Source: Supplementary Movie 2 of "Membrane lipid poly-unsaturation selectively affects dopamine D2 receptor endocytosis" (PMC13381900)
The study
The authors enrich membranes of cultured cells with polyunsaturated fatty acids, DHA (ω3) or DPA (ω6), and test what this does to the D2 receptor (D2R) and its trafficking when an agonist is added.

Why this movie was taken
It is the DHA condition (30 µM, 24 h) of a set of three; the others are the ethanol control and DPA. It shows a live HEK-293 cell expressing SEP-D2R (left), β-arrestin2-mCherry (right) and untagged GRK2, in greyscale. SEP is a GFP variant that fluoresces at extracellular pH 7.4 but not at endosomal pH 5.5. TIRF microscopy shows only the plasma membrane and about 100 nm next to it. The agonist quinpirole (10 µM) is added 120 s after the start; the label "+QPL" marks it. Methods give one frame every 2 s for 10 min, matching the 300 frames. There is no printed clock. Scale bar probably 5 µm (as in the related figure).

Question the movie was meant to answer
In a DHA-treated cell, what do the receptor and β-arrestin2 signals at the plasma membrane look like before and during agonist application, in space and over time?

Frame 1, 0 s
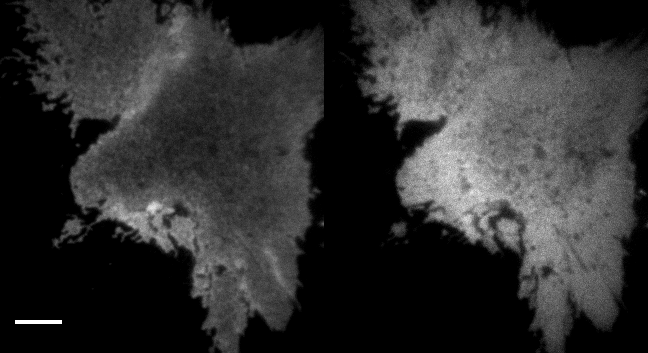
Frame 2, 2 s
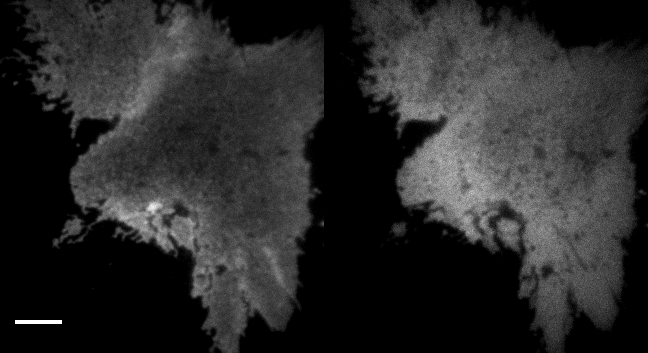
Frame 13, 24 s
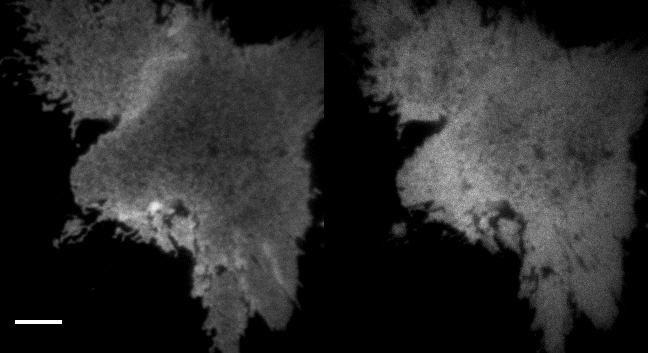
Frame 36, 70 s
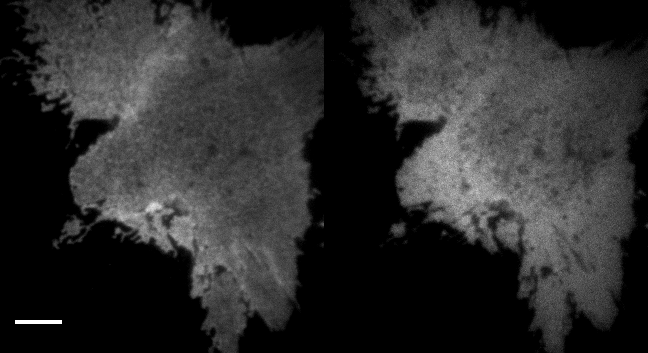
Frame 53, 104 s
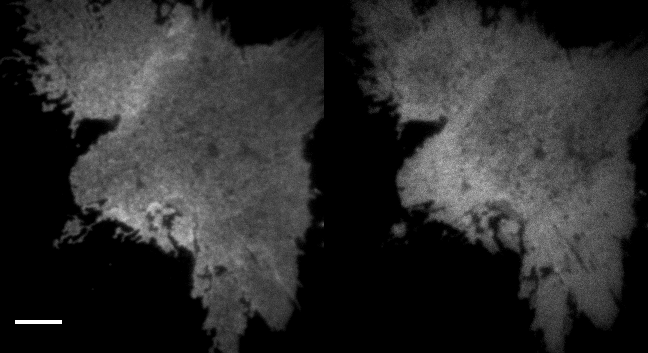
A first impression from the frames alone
Surface D2R fills in from a dim centre before any agonist, while arrestin stays level. Seen: at 0 s SEP-D2R is dim under both cell centres and brighter at the rims and contact band. By 118 s the centres have caught up, a gain of about 60% by the notes' estimate, while β-arrestin2 is nearly flat after its first-frame drop. Inference: this pattern suits receptor diffusing in from the edges and dorsal membrane to refill a footprint bleached while the cell was being found and focused. That idea is not in the notes and would make the movie an accidental recovery experiment on D2R mobility in a DHA-loaded membrane. A cleft under the cell becoming less acidic, fluorophore photophysics, or receptor delivery could also explain it. Whatever the cause, the moving baseline could hide early internalization after quinpirole. The notes report a similar rise in the ethanol and DPA cells, so DHA is not required, but its rate could differ with lipid.

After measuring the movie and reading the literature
Surface receptor refills dim cell centres before drug
In the two minutes before the drug is added, the fluorescent dopamine receptor under the middle of the cells brightens by about 30 to 60 percent while the outermost rims gain 0 to 11 percent; this is seen in 3 of 3 comparable movies, control included, and may be the refilling of membrane bleached before recording, which was not tested directly.

Before quinpirole, the receptor signal under these cells is not steady. In the DHA movie SEP-D2R begins dim under the middle of the main cell and its neighbour, and bright at rims and along their contact. Over two minutes the innermost region gains about 60% (a box at the darkest point doubles) while the outer rim gains 2%; β-arrestin2 changes by +4% at the centre and -10% at the edge after a first-frame drop. Saturation, clipping and repeated frames do not explain it. The rise is present in 3 of 3 comparable fields: ethanol centres gain 45% and rims 11%, DPA 31% and 0%. In ethanol about 10% is shared with arrestin. DHA is not required. It is absent in the one ppH movie of D2R.

The cause is untested. The needed experiments (darkness before recording, deliberate footprint bleach, buffered medium, a pH-insensitive label) cannot be run on these files, and no earlier exposure is documented. One available test went against diffusion: a uniform local refill fitted better in 3 of 3 fields, though barely in DHA. Published D2R mobility also predicts too little gain in 3 of 3, and the wrong order of timing in ethanol.

Other evidence favours refilling from the edges. In the DHA field two dim centres flank a contact band that gains less, so the pattern follows cells more than the laser spot; the DPA contrast is weak. With rim drift removed, half-rise time lengthens inward in 3 of 3 fields, by 2.4 to 4.0 s per µm, whereas simulated uniform recovery shows no delay. Without that correction the delay remains in 2 of 3, and the outermost bins of the first binning break the order. I put a bleached footprint refilled mainly by diffusion at about 0.45. Delivery remains open: few bright flashes were found, but dim ones would be missed. Cleft pH also remains open, and the flat perfused movie fits it as well as a different light history.

The paper calls the initial signal homogeneous. Fig. 6A's DHA panel hints at the dim centre; Supplementary Fig. 4's images were not opened. With my own cluster regions, referencing to all 60 baseline frames gives a DHA rise of 15.9 grey levels against 9.7 from the last 20 s; ethanol 35.9 against 28.2, DPA 37.0 against 30.6. Local background subtraction removes most of this, and Fig. 6B's near-flat baseline suggests little effect on published means. The nearest known result is deliberate whole-cell bleaching of GLT1-SEP. This is a real, repeated baseline drift, useful mainly as a caution.

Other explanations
Bleached footprint refilled by recycling or delivery from an acidic, unbleached pool, alone or mainly (about 0.2). For: uniform local rate fits better in 3 of 3; GLT1-SEP refills a whole-cell bleach with a membrane lifetime of about 22 s. Against: inward delay (3 of 3 normalised, 2 of 3 not); only 8, 3 and 3 flash candidates (DHA, ethanol, DPA) in 530-650 µm2 over about 100 s, with 93-97% recall for injected flashes as bright as the local membrane. Recall is only 27-77% at 60% amplitude, so dim or non-flash delivery is untested.
Cleft under the cell becoming less acidic (about 0.15). For: follows cell outlines; would affect SEP and not mCherry; uniform-rate fit; movie 4, locally perfused with buffered saline, lacks the rise. Against: buffered protons should cross 8 µm in well under a second (established knowledge, estimate), too fast for the inward delay; the ppH assay relies on quenching basal receptor with 2 s pulses. Quench at centre against edge could not be measured. Medium was FluoroBrite under constant flow.
Cell flattening or focus drift (about 0.1). Against: arrestin at the centre changes only +4% (DHA) and +1% (DPA). It contributes in ethanol, where both channels rise about 10%.
SEP photophysics or illumination profile (about 0.06). Against: flat right rim and contact-band contrast in DHA; weaker in DPA.
Display or file artefact (about 0.04). Against: edge and centre differ in the same frames.

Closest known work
Nearest: PMC8079145 (opened in passages): whole-cell photobleaching of GLT1-SEP and recovery by surface turnover. Same: SEP-tagged surface protein recovering after a wide bleach, delivery against diffusion. Differs: deliberate two-photon bleach, astrocyte transporter. Left as new: only an apparently unintended version for SEP-D2R in 3 TIRF fields, with cause untested.
PMC5913388 (opened in passages): D2R single-molecule diffusion, 0.10 µm2/s median. Same receptor; no footprint refilling.
PMC6504784 (opened in passages): FRAP of µ-opioid receptor on the lower membrane of HEK293, D 0.084 µm2/s, 67% mobile. Same cell line, membrane and principle; small deliberate spot.
PMC4726318 (opened in passages): simulated D2R D 0.46 with high DHA and 0.22 µm2/s with low. Lipid dependence; simulation only.
PMC7652837 (opened in passages): receptor diffusion slower in basal than apical membrane; no refilling. PMC8401772 (opened in passages): D2L quantum-dot tracking. PMC10221041 (not opened, abstract only): FRAP review. Seven searches found no report of this drift for SEP-D2R.

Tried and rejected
First diffusion fits were numerically unstable for D of 0.25 and above and are discarded, and their uniform-recovery comparison with them; redone in checks. A first version of the a check script failed. Mixed diffusion plus local rate did not beat local rate alone in 3 of 3. ppH panels could not give absolute quenching because each has its own contrast. Movie 5 (TfR-Lime) has punctate signal and is a poor control. The first reader's test, that the centre brightening everywhere at once rules out refilling, is too strict: a long bleach leaves a smooth hole that can fill almost in step.

